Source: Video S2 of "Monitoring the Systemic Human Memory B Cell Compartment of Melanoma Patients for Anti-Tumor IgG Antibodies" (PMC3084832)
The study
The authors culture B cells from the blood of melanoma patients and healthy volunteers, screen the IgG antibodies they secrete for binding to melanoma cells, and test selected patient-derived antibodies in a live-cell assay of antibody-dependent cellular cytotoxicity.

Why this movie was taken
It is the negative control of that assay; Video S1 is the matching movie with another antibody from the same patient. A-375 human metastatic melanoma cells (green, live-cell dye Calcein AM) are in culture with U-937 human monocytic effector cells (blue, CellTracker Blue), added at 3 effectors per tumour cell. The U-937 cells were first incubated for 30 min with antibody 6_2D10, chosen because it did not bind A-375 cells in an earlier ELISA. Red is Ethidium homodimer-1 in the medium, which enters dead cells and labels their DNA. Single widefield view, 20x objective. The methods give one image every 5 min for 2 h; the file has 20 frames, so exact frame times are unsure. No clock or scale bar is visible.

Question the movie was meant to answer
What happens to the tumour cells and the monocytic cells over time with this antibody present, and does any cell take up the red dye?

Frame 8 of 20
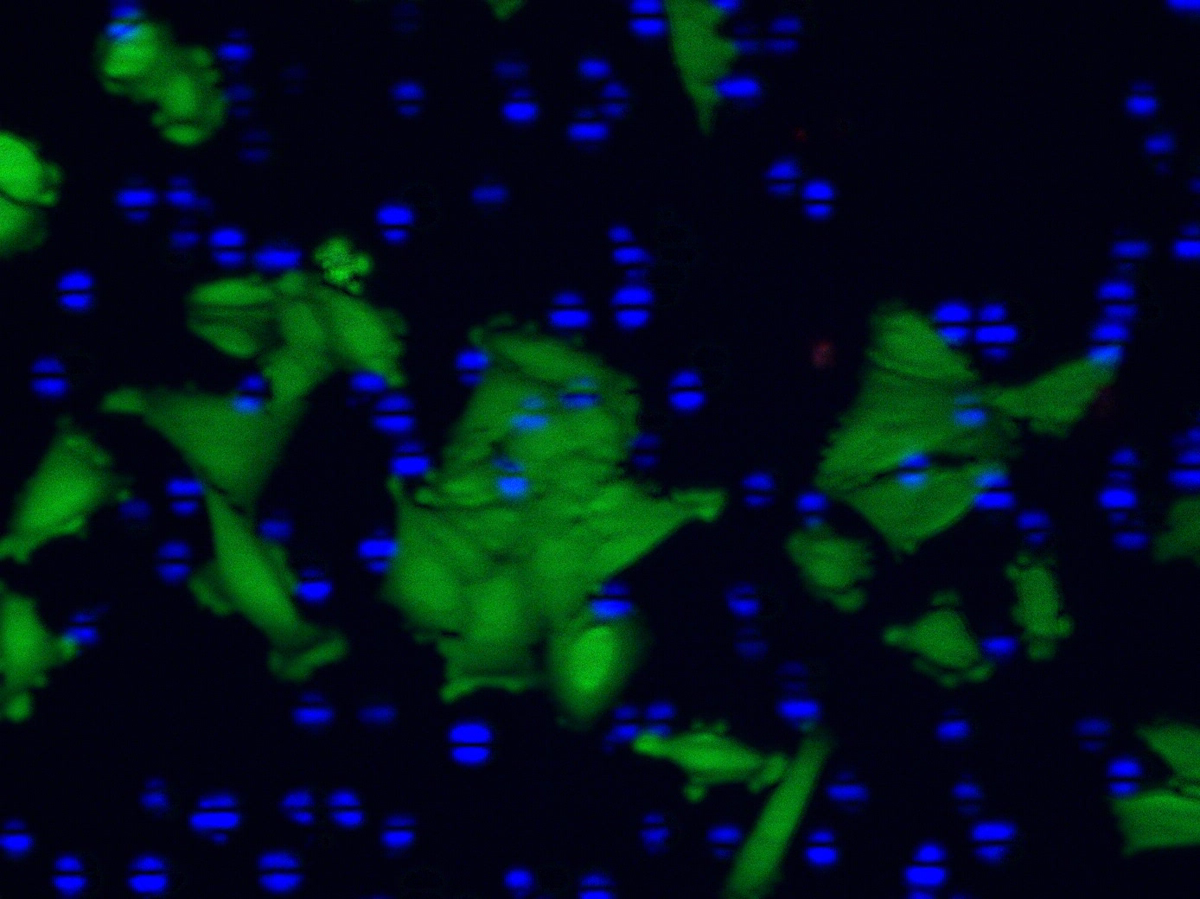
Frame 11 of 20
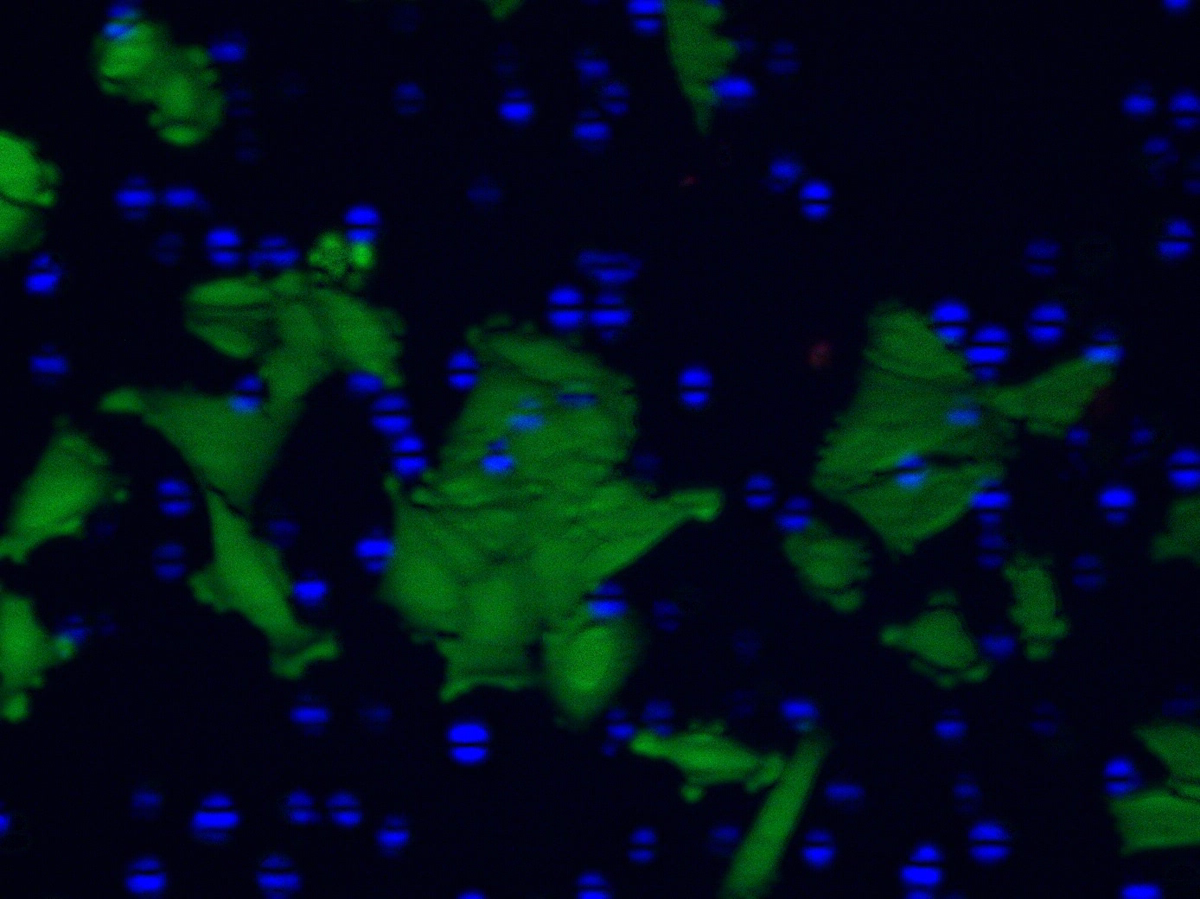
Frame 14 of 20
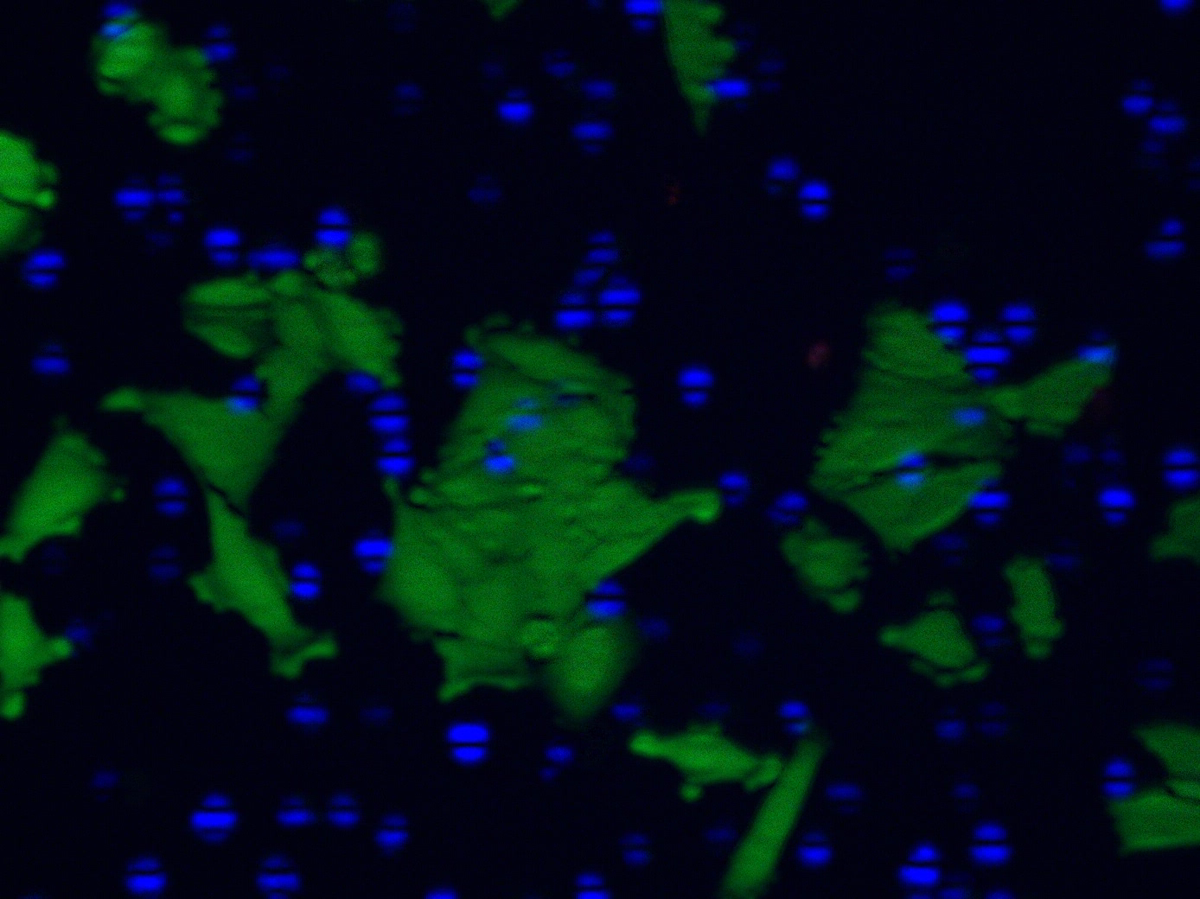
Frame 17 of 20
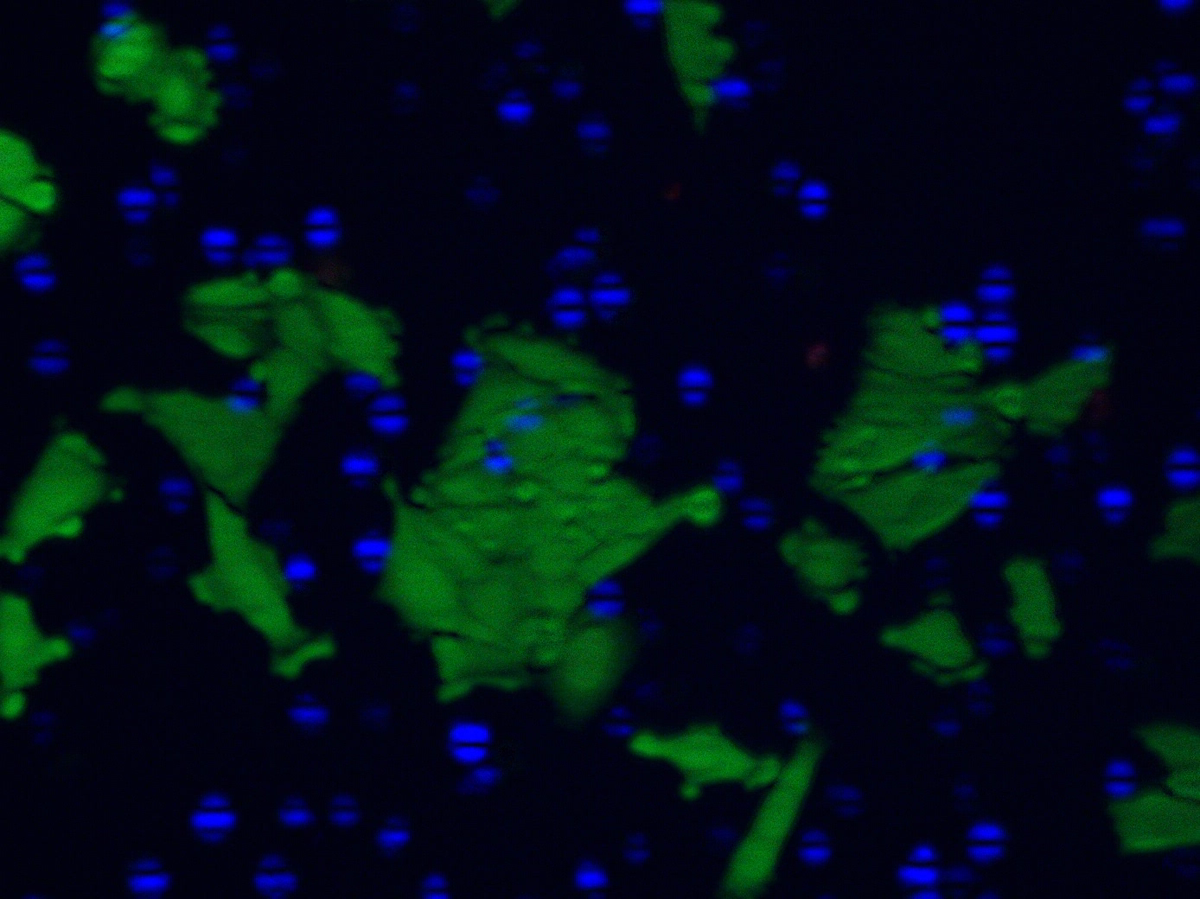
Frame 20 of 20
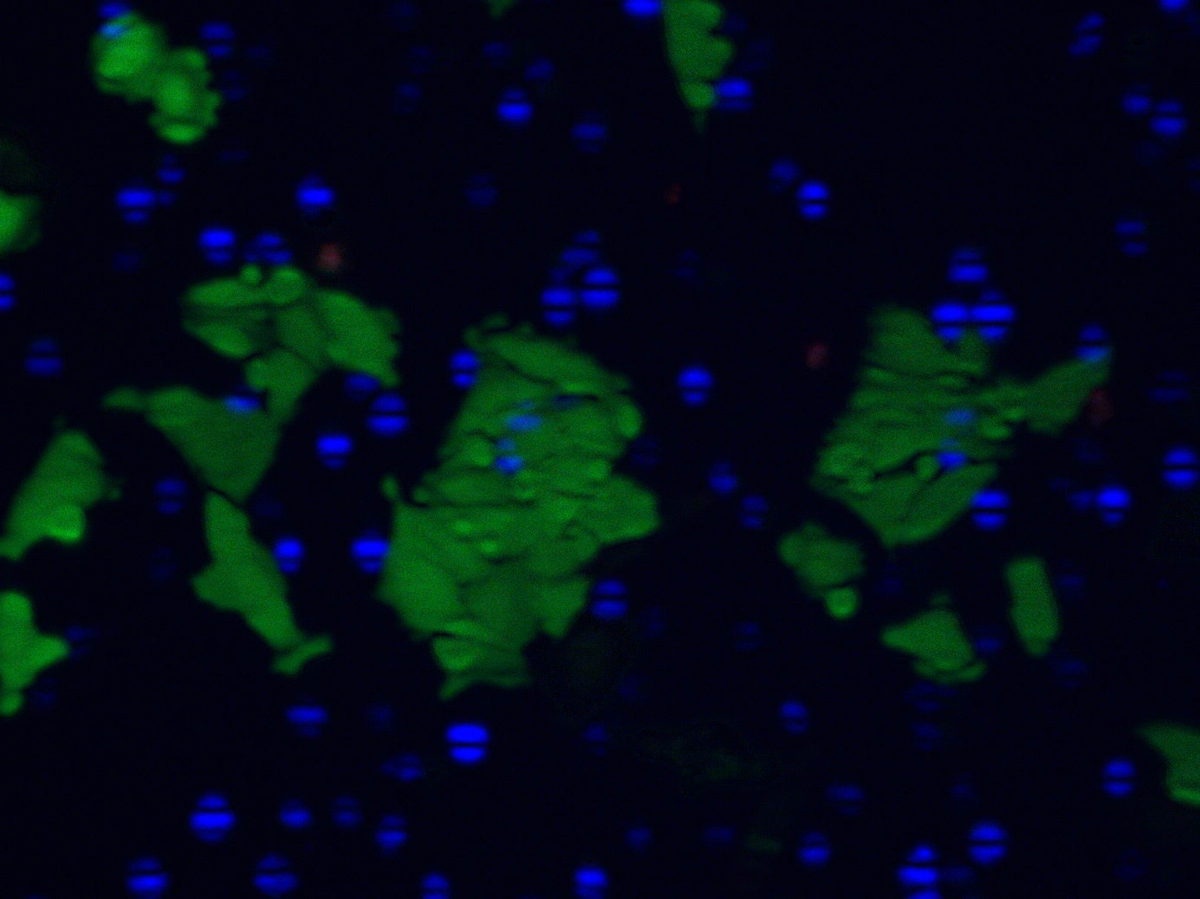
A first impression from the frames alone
Late calcein loss follows a staggered order, with two touching or nearby pairs emptying one frame apart. Seen: the lower right-margin cell empties first. The rod and the island's arm are next, mostly gone by frame 19. The knobbed cell touching the rod and the broad cell near the arm are still visible in frame 19 and gone in frame 20. Other cells of the same island keep sharp outlines and calcein. Inference: membrane failure may pass locally, through released contents, shared tension or a local toxin, rather than striking cells at random. The left-margin cell empties at the same stage far away, so a field-wide stress with chance ordering remains possible. The control antibody was not expected to produce this loss.

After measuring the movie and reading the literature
Control melanoma cells empty late, without detectable order
In the last three frames of one negative-control movie, 7 of about 37 melanoma cells abruptly lose their green live-cell dye, and with so few events no spread from neighbour to neighbour can be told apart from chance.

This is the negative control of a killing assay, so its tumour cells should keep their green calcein. Near the end, 7 of about 37 listed cells do not. The cause cannot be tested here: no movie lacks light, antibody or effector cells.

The observation holds. The lower right-margin cell falls from 65 to 4 grey levels at frame 18, the rod and island arm at frame 19, and the broad and left-margin cells and a right-margin cell the first reader missed at frame 20; the knobbed cell also goes at frame 20. The image is stable and neighbours stay sharp. Faint outlines stay in place, so the cells did not float off.

The inference, that failure passes locally, is not supported. It rests on two pairs one frame apart, but all seven losses fall in three frames: shuffling puts both pairs within one frame 62% of the time and exactly one apart 19%. Emptied cells are not significantly clustered, and time is unrelated to distance. The partner of the first late cell to empty keeps its dye to the end.

Some measurements lean the other way. Cells near an already emptied one go next in 2 of 9 cell-frames, others in 4 of 61 (p=0.17). In Video S1, with 37 abrupt losses, touching pairs are slightly but not significantly closer in time (p=0.11). Simulations show that strong spread would usually be detected and weaker spread would not. Six of seven losses lie in the lower field (p=0.03, post hoc), which would suit a regional stress; background gives no support, but illumination was not measured. U-937 contact is no commoner in emptied cells, 3 of 7, than in survivors, 16 of 30.

Membrane failure is likely but inferred. Red is nearly absent over the seven, though only one to three frames were available; in S1 red develops slowly if at all, and a small S2 body that emptied at frame 16 reddened.

My best reading is staggered loss in individual cells under a shared late stress, about 65%. The paper reports 95% viability and does not mention these losses. Its 120 min image, resembling frame 19, already lacks three of the seven cells without comment; four more go in frame 20. Spreading death is established elsewhere with controls. What remains is a small note about this control, not a new phenomenon.

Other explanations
1. Local spread by contact, released contents or toxin, about 12%. For: rod then touching knob, arm then nearby broad cell; 2 of 9 versus 4 of 61 cell-frames. Against: p=0.17, no clustering excess, touching survivors. Mechanisms untested. Simulated power 81-87% if 90-100% of deaths are neighbour-driven, 61% at 70%, 35% at half: only strong spread is disfavoured. 2. Regional stress or position in the light field, about 15%. For: 6 of 17 cells below y=500 versus 1 of 20 above, p=0.033; border cells 4 of 10 versus 3 of 27, p=0.07, both uncorrected; S1 earlier emptying lower in the field, rho=-0.33, p=0.049. Against: background, a poor illumination proxy, is nearly flat vertically (green 1.17-1.33; blue 15.3-18.3, highest in the centre columns). S1 shows no radial trend (rho=-0.07, p=0.67). Illumination was not measured. 3. Direct U-937 attack, about 6%. Contact in frames 15-17 for 3 of 7 emptied versus 16 of 30 surviving cells, p=0.69 (2 of 7 versus 14 of 30 at a stricter threshold, p=0.67). Soluble products untested. 4. Optical artefact or detachment, about 2%: drift and focus excluded, outlines stay in place.

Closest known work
Nearest opened: PMC11947162 (passages): ferroptosis spreads to touching neighbours, dead cells clustered (Hopkins 0.67 versus 0.43 control). Same question, lytic death in neighbours; differs in an optogenetic trigger, controls and a positive clustering result. PMC11639682 (passages): ferroptotic trigger waves at 5.5 um/min, initiations random (Poisson), light used to start them; differs in erastin priming and mm-long fronts, not seen here. PMC8718804 (passages): blue-light phototoxicity in PC3 cells, including delayed death; only makes a light cause plausible. PMC3084832: source. What is left as new: only that 7 of about 37 cells in this control movie empty abruptly in its last three frames, four after the printed end point; no new spreading phenomenon.

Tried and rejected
Drift and brightness. Step-loss detection in both movies, S1 as positive control; the single S2 frame-2 hit is a drift-edge sliver, and small S1 hits were excluded by size >1800 px. Shuffle, nearest-neighbour, time-distance and power tests; exposure hazard, U-937 contact, background map and inclusion of the frame-16 body. Prior dimming does not predict all emptying: broad, arm and left-margin cells fell to 0.53-0.67 of frame 9 by frame 17, the lower right-margin cell to 0.71, but knob, rod and upper right-margin cells were 0.80-0.81, within the retained range 0.74-0.95. Limits: hand cell list; dropping 6 random island cells changes the pair test from p=0.27 to a median 0.16. S1 segmentation may merge simultaneous neighbours or split body and balloon.

